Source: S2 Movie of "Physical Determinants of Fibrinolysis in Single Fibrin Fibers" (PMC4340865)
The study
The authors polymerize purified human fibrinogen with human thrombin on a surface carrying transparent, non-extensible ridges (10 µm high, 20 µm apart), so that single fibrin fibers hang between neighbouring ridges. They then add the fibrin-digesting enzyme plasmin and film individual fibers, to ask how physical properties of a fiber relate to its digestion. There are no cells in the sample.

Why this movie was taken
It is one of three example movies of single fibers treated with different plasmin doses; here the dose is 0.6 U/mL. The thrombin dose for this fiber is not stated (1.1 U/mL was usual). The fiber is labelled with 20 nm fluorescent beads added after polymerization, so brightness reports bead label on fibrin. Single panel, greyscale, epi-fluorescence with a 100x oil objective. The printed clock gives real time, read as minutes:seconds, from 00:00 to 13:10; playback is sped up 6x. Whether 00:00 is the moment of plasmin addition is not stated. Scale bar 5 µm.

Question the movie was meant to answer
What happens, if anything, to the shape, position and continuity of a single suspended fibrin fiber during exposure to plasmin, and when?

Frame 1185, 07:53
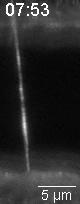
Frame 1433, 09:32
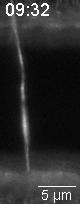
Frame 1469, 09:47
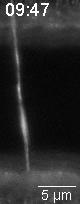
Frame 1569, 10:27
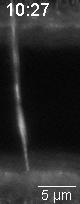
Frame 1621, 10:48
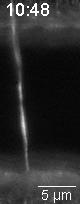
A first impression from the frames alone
Most of the lower half's lengthening does not appear as slack, and bead creep continues after the fiber is already slack. Shown (notes): the middle bead-rich stretch moves toward the upper ridge by about 0.3 µm at 09:47, 0.4 µm at 10:27 and 0.5 µm at 12:27, while the lowest spots return to their first positions. The in-plane extra length is only about 0.4-0.6% of roughly 20 µm, or about 0.1 µm. Inference: unless much slack is hidden in depth, about 0.4 µm has been taken up by shortening of the upper half or by its sliding onto the upper ridge. Elastic recoil of a less digested upper half would explain creep while tension remains, but it should stop when tension is gone. The continued creep after 08:00 suggests slow retraction of the upper fibrin, capture of fiber by the ridge edge, or projection of a bow in depth. It also argues against slipping anchors as the source of slack: fiber paid out from the upper ridge should let the beads move away from it, and slip at the lower ridge should displace the lowest spots.

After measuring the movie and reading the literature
Slackening clot fiber's apparent shortening fails focus test
As an enzyme slackens this clot fiber, its bead marks seem to drift a few tenths of a micron toward one ridge, but among equally sharp pictures the drift of the middle beads relative to the lower ones is no larger than refocusing gives on a taut fiber.

Missing tests first. The claim needs depth, an independent anchor reference and sharp spots. There is no z-stack, ridge texture moves with focus, and the one test I could add, width-matched tracking, came out against it.

A fibrin fiber between ridges is born under tension; partly cut by plasmin, it can lengthen and go loose instead of snapping, as the source paper reports. The first reader asked where the added length goes, because the middle beads creep 0.3-0.5 µm toward the upper ridge while little slack is seen, and proposed a shortening or sliding upper half.

Seen: that creep is in the pixels (0.29, 0.34, 0.49 µm). About 0.2 µm of it is shared by middle and lower stretches before slack, so it is translation. The lower spots do not clearly return.

The movie holds its own control: at 00:24-00:36 the operator refocuses on a taut fiber, and the same tracker reports 2-7 px relative shifts. Among equally sharp frames, the middle-to-lower distance after slack is unchanged: -0.1 px (n=5) and +0.2 px (n=3), against -0.7 to +0.2 taut (n=18). Against me, at moderate blur the late shift, -2.7 to -3.3 px, exceeds the only two taut frames of that blur, and nothing after 12:15 is sharp. A late real shift is therefore not excluded. Against D rather than C, the last sharp frames give -0.7 px, marginally outside the taut range.

Ridges appear to converge by 4.9 px, which refocusing imitates. Late mid-span is blurred while fiber on the upper ridge and the lowest stretch are sharp, so part of the slack lies in depth. My optical estimate hides only about 0.1 µm, so depth alone does not balance the reader's books.

Fig 2 sample 5 appears to be this fiber (inference). Refocused, it shows a conspicuous kink in the upper half, with about 3.7% in-plane extra length by eye: slack does appear. The topmost 4 µm there still looks about 0.5 µm shorter, a point against me that projection may explain.

Other movies: S1 shows no shortening near the ridge; S3 shows -3% near the upper edge and +9% below, a weak hint, measured from a fixed row. Clear repeats: 0 of 2.

Untested: cause, mechanism, slip. The nearest other paper opened, PMC10081780, reports elongation and bead protection, not local strain in the passages read. What remains is a hint of uneven length change in single fibers, one example each.

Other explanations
(1) Real uneven elongation, lower half lengthening more, with slack held in depth and no upper shortening: about 15%. For: S3 and S1 mid-spans lengthen most (2 of 2); late B-C at moderate blur exceeds taut. Against: sharp S2 frames show no B-C change.
(2) Upper root shortens, or fiber is drawn onto the ridge or the fork zippers: about 10%. For: topmost stretch looks shorter in S2 by peak positions, in hand-read Fig 2J, and by 3% in S3. Against: S1 does not; correlation in sharp S2 frames is inside the taut range; ridge shade edge moves with focus and overlaps the stretch; the root is out of focus in J.
(3) Anchors slip and pay out fiber: about 4%. Not testable here, since ridge texture moves with focus. The reader's argument against it is therefore weak too.
(4) Ridges really approach: under 1%; refocusing mimics it.

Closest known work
PMC4340865 (source, opened): same fibers, whole-fiber elongation with lost prestrain; no bead-by-bead tracking.
PMC10081780 (opened, keyword passages), nearest other paper: bead-labelled fibers on ridges elongate and lose tension; bead density is proposed to protect fibrin; beads bind less near ridges. No local strain found in the passages read.
PMC11703044 (opened, keyword passages): model of single-fiber lysis; no elongation map found.
PMC5467299: abstract only.
Left as new: only an untested hint that length change is uneven along a fiber.

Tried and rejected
My first version took 'sharpest third of each bin' (B-C -1.05 px at 1697) as real shift; width matching shows those frames were still blurred (1.2-1.4 px), so that 0.14 µm is withdrawn. 'A-B lengthens by 9% in the movie' is withdrawn as secure because correlation disagrees. Ridge texture as drift reference rejected. Windows (26,50), (160,176) and (104,118) rejected for low correlation or locking to a neighbour (+7 px); the gap window flips sign late. A check crashed and a check returned nothing; redone in checks. Fig 2 file is not in the sandbox, so its distances are read by eye. Not runnable: 3D tracking, tracking of spots on the upper ridge.

